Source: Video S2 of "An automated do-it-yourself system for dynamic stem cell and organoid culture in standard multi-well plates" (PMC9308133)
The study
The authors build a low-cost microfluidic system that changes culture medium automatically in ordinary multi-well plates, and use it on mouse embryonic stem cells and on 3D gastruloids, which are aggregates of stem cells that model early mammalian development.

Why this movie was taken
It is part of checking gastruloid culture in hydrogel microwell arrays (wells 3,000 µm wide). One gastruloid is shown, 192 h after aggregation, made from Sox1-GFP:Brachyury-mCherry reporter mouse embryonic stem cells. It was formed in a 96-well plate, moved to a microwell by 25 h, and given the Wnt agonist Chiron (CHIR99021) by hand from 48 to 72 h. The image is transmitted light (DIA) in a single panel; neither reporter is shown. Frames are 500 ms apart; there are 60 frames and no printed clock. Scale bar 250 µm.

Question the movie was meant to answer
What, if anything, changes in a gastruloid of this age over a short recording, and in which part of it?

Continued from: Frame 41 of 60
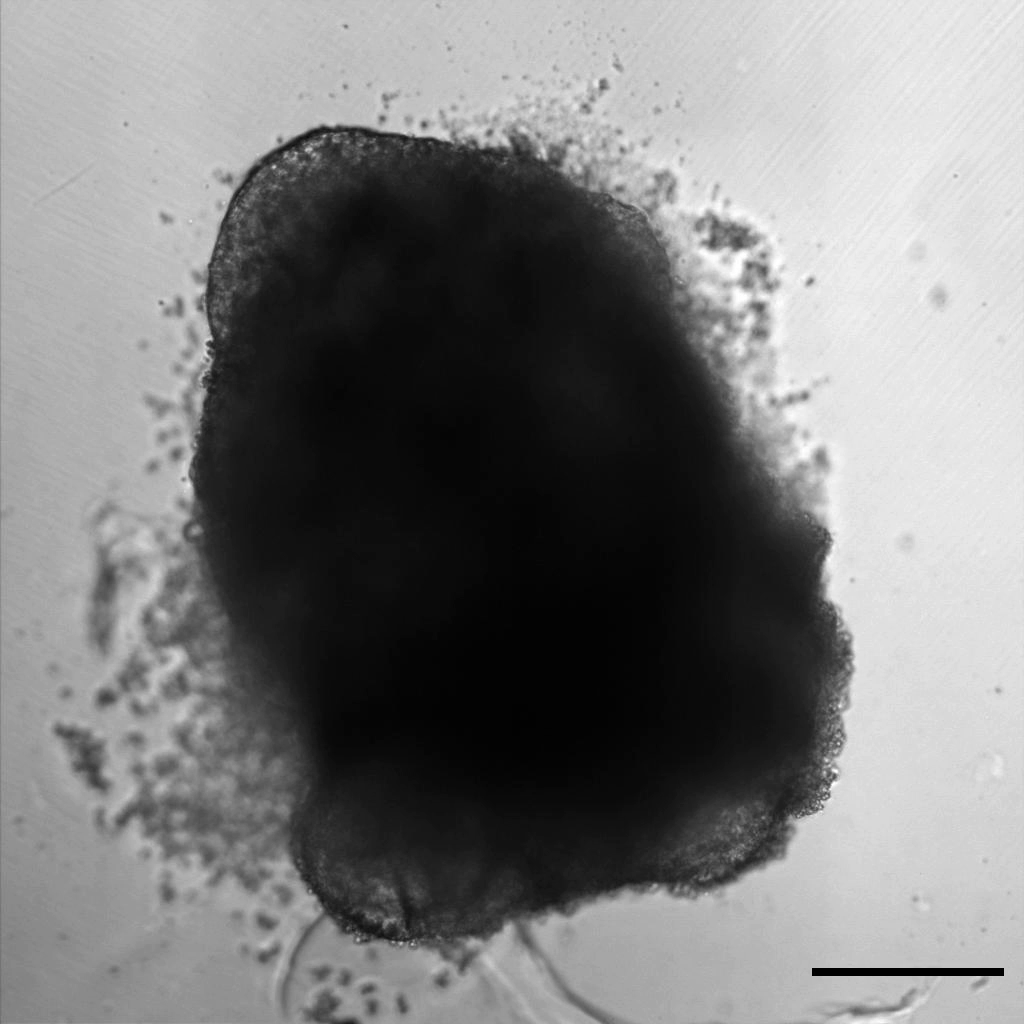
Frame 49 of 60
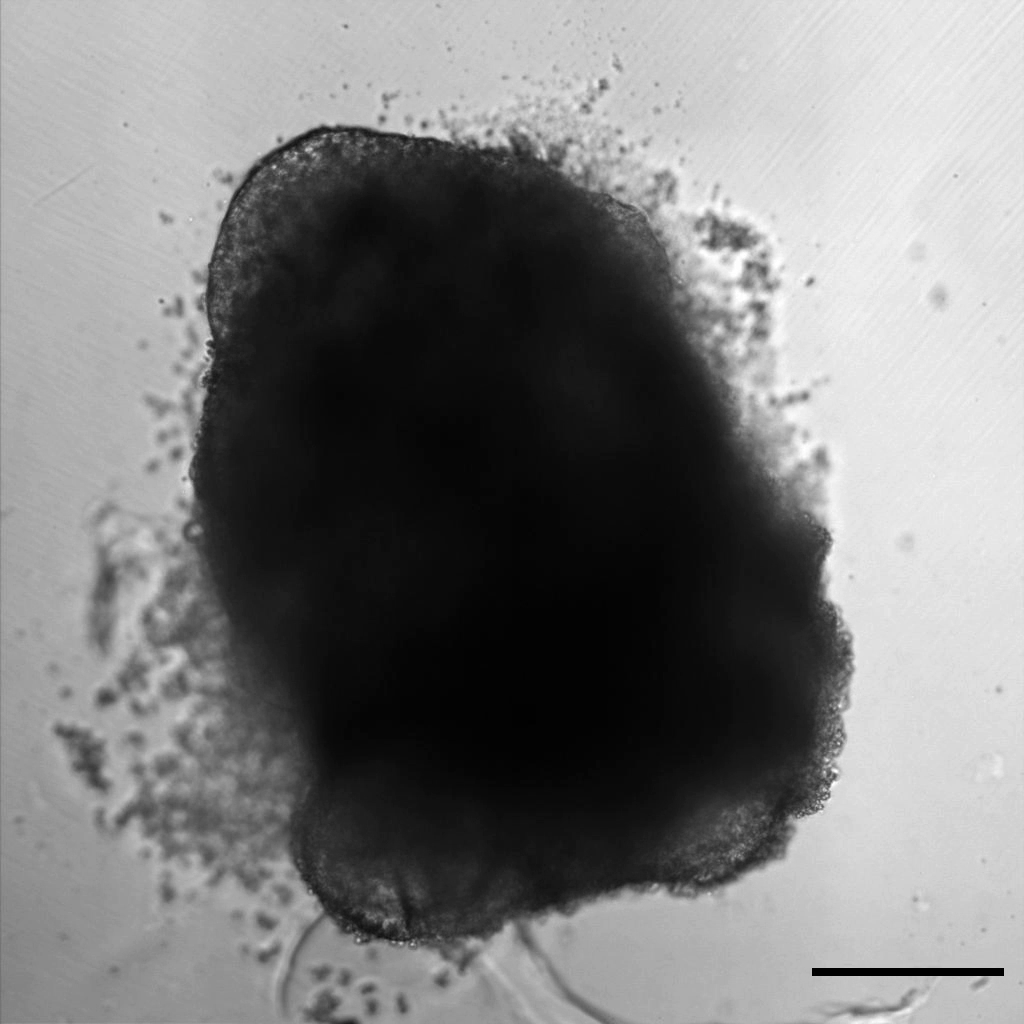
The contractile tissue at the lobed end twitches strongly again at 22 s. Within half a second the lobe's smooth border is pulled inward by about 4-7 µm, with the tissue inside it converging beneath the lobe, and by the next half second it is back at rest. The thin-walled bulge moves less, by up to about 2 µm, and the rough opposite end shifts about 1 µm outward, while loose cells outside stay still. The pull has the same form and centre as the strong one at 15 s, so the same cells are probably excited together each time.

Weaker displacements flank this twitch: under a micrometre at 21 s, with the late-stage pattern, and about half a micrometre at 23 s. Together they fit beats about a second apart, with only the middle one sampled near its peak. The 7 s between the two strongest pulls is therefore not a beat interval, since several contractions were caught in earlier seconds and others probably fell between samples. A stable, repeatedly triggered domain strengthens the cardiac-like interpretation without proving it.

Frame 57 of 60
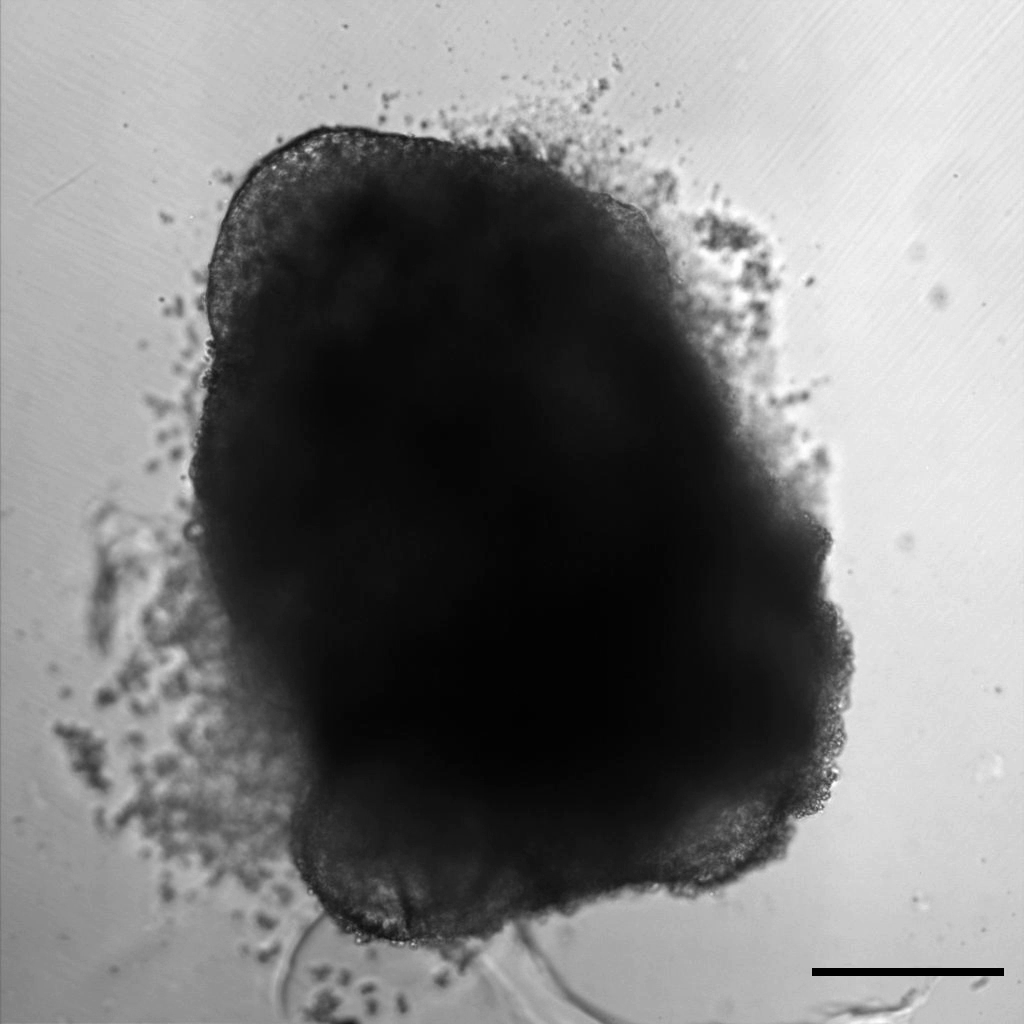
The contractile tissue at the lobed end keeps beating, with a clear twitch at 27 s and a smaller one at 24.5 s. At 27 s the lobe's smooth border is pulled inward by about 3-6 µm; at 24.5 s it moves about 1-2.5 µm. Both times the tissue converges on the same spot beneath the lobe and the margin is back at rest half a second later. The rough opposite end again shifts slightly outward, by about half a micrometre to a micrometre in the stronger twitch, and the loose cells stay still.

The twitches at 22, 24.5 and 27 s are evenly spaced, 2.5 s apart. Slight shifts of less than half a micrometre at 25.5 and 28 s hint at further beats between or after them that sampling mostly missed. A steady rhythm of about 1-1.25 s would give this pattern, as would a slower one with small aftershocks; a sampling interval of half a second cannot decide. Either way, recovery is complete after each pull and the domain is triggered repeatedly.

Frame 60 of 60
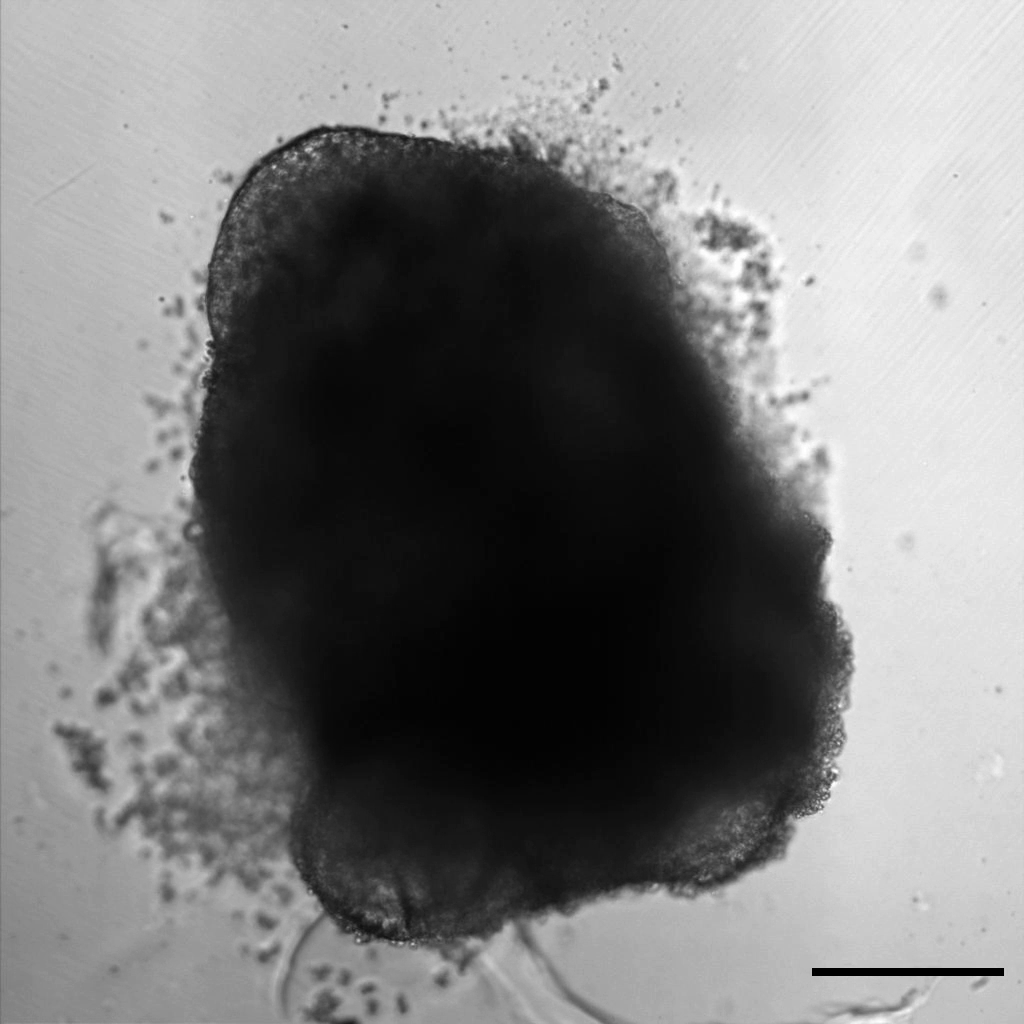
The contractile tissue at the lobed end shows no clear twitch in these last 1.5 s. The lobe's border, the neighbouring bulge and the rough opposite end stay within about half a micrometre of their resting lines. The last strong pull was at 27 s, 2.5 s before the end, so a pause or beats caught only at their margins are both possible.

Over 30 s, this gastruloid therefore beats repeatedly while its overall form stays constant. Clear contractions were caught at 8-12 s, 15 s, 22 s, 24.5 s and 27 s, and the best-sampled run, at 8-12 s, came once a second. The main shortening lies beneath the lobe and toward the neighbouring bulge, and the opposite end is pushed slightly outward each time. That fits a probably cardiac-like domain pulling on, and deforming, passive tissue. Beats differ greatly in apparent size, but half-second sampling catches a twitch shorter than a second at different stages, so this need not mean that their strength varies. Calcium imaging or a cardiac marker would be needed to confirm identity, and faster imaging to establish the rhythm.

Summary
This eight-day gastruloid contains a beating domain at its rounded, smooth-bordered end, probably cardiac-like, coupled to tissue that it deforms. If so, a calcium rise would activate actomyosin in many connected cells, and calcium removal would let them relax while the surrounding tissue recoils.

In the first 8 s the margins made only sub-micrometre shifts, in every second frame. A clear contraction came at 8 s (frame 17), followed by smaller ones at 9, 10, 11 and 12 s. At 15 s (frame 31) the lobe's border was pulled inward by about 4-6 µm within half a second; half a second later the lobe had largely recovered while the neighbouring thin-walled bulge was still drawn in, and by 16 s all was at rest. Strong pulls of the lobe followed at 22 s (frame 45) and 27 s (frame 55), a smaller one at 24.5 s (frame 50), and weak ones at 18.5 and 21 s. The opposite end moved outward by up to about 2 µm with the beats. Loose cells stayed still and overall form did not change.

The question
The change is repeated, brief, reversible contraction, strongest beneath the lobed end and toward the neighbouring bulge, with no visible growth or lasting change in shape. Frames 16-18 and 44-46 each show rest, contraction and recovery; frames 19-25 show a once-a-second rhythm; frames 31-33 show the pull shifting from lobe to bulge. The still loose cells rule out drift.

The movie answers clearly that the gastruloid beats, and where the margin moves most. It answers only partly how: the opaque core hides the source of force, sampling every half second is too coarse for twitches shorter than a second, and transmitted light without a marker cannot identify cardiac cells.

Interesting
1. Contraction is centred at one end. In other mouse gastruloids, given cardiogenic factors, beating areas appear by day 7, mainly anteriorly (PMC11585638), so this lobe may be anterior. I am confident of the location but not of its axial identity. Brachyury at the opposite end, together with cardiac troponin T staining in the lobe, would test it.

2. The clearest run of beats comes once a second, close to the roughly 60 per minute of the early mouse heart soon after its first beats (PMC5059139). Later gaps and size differences could be real irregularity or undersampling. I am confident of the run, not of a steady rhythm throughout. Imaging at 20 or more frames per second with a calcium reporter would separate these.

3. Within one twitch the pull passes from the lobe toward the bulge, and the far end is pushed outward. This suggests excitation spreading through coupled cells, and force passed on by passive, nearly incompressible tissue. I am moderately sure of the sequence, which rests on one beat, and less sure of its cause. Optical mapping, and local laser cuts during beating, would test it.

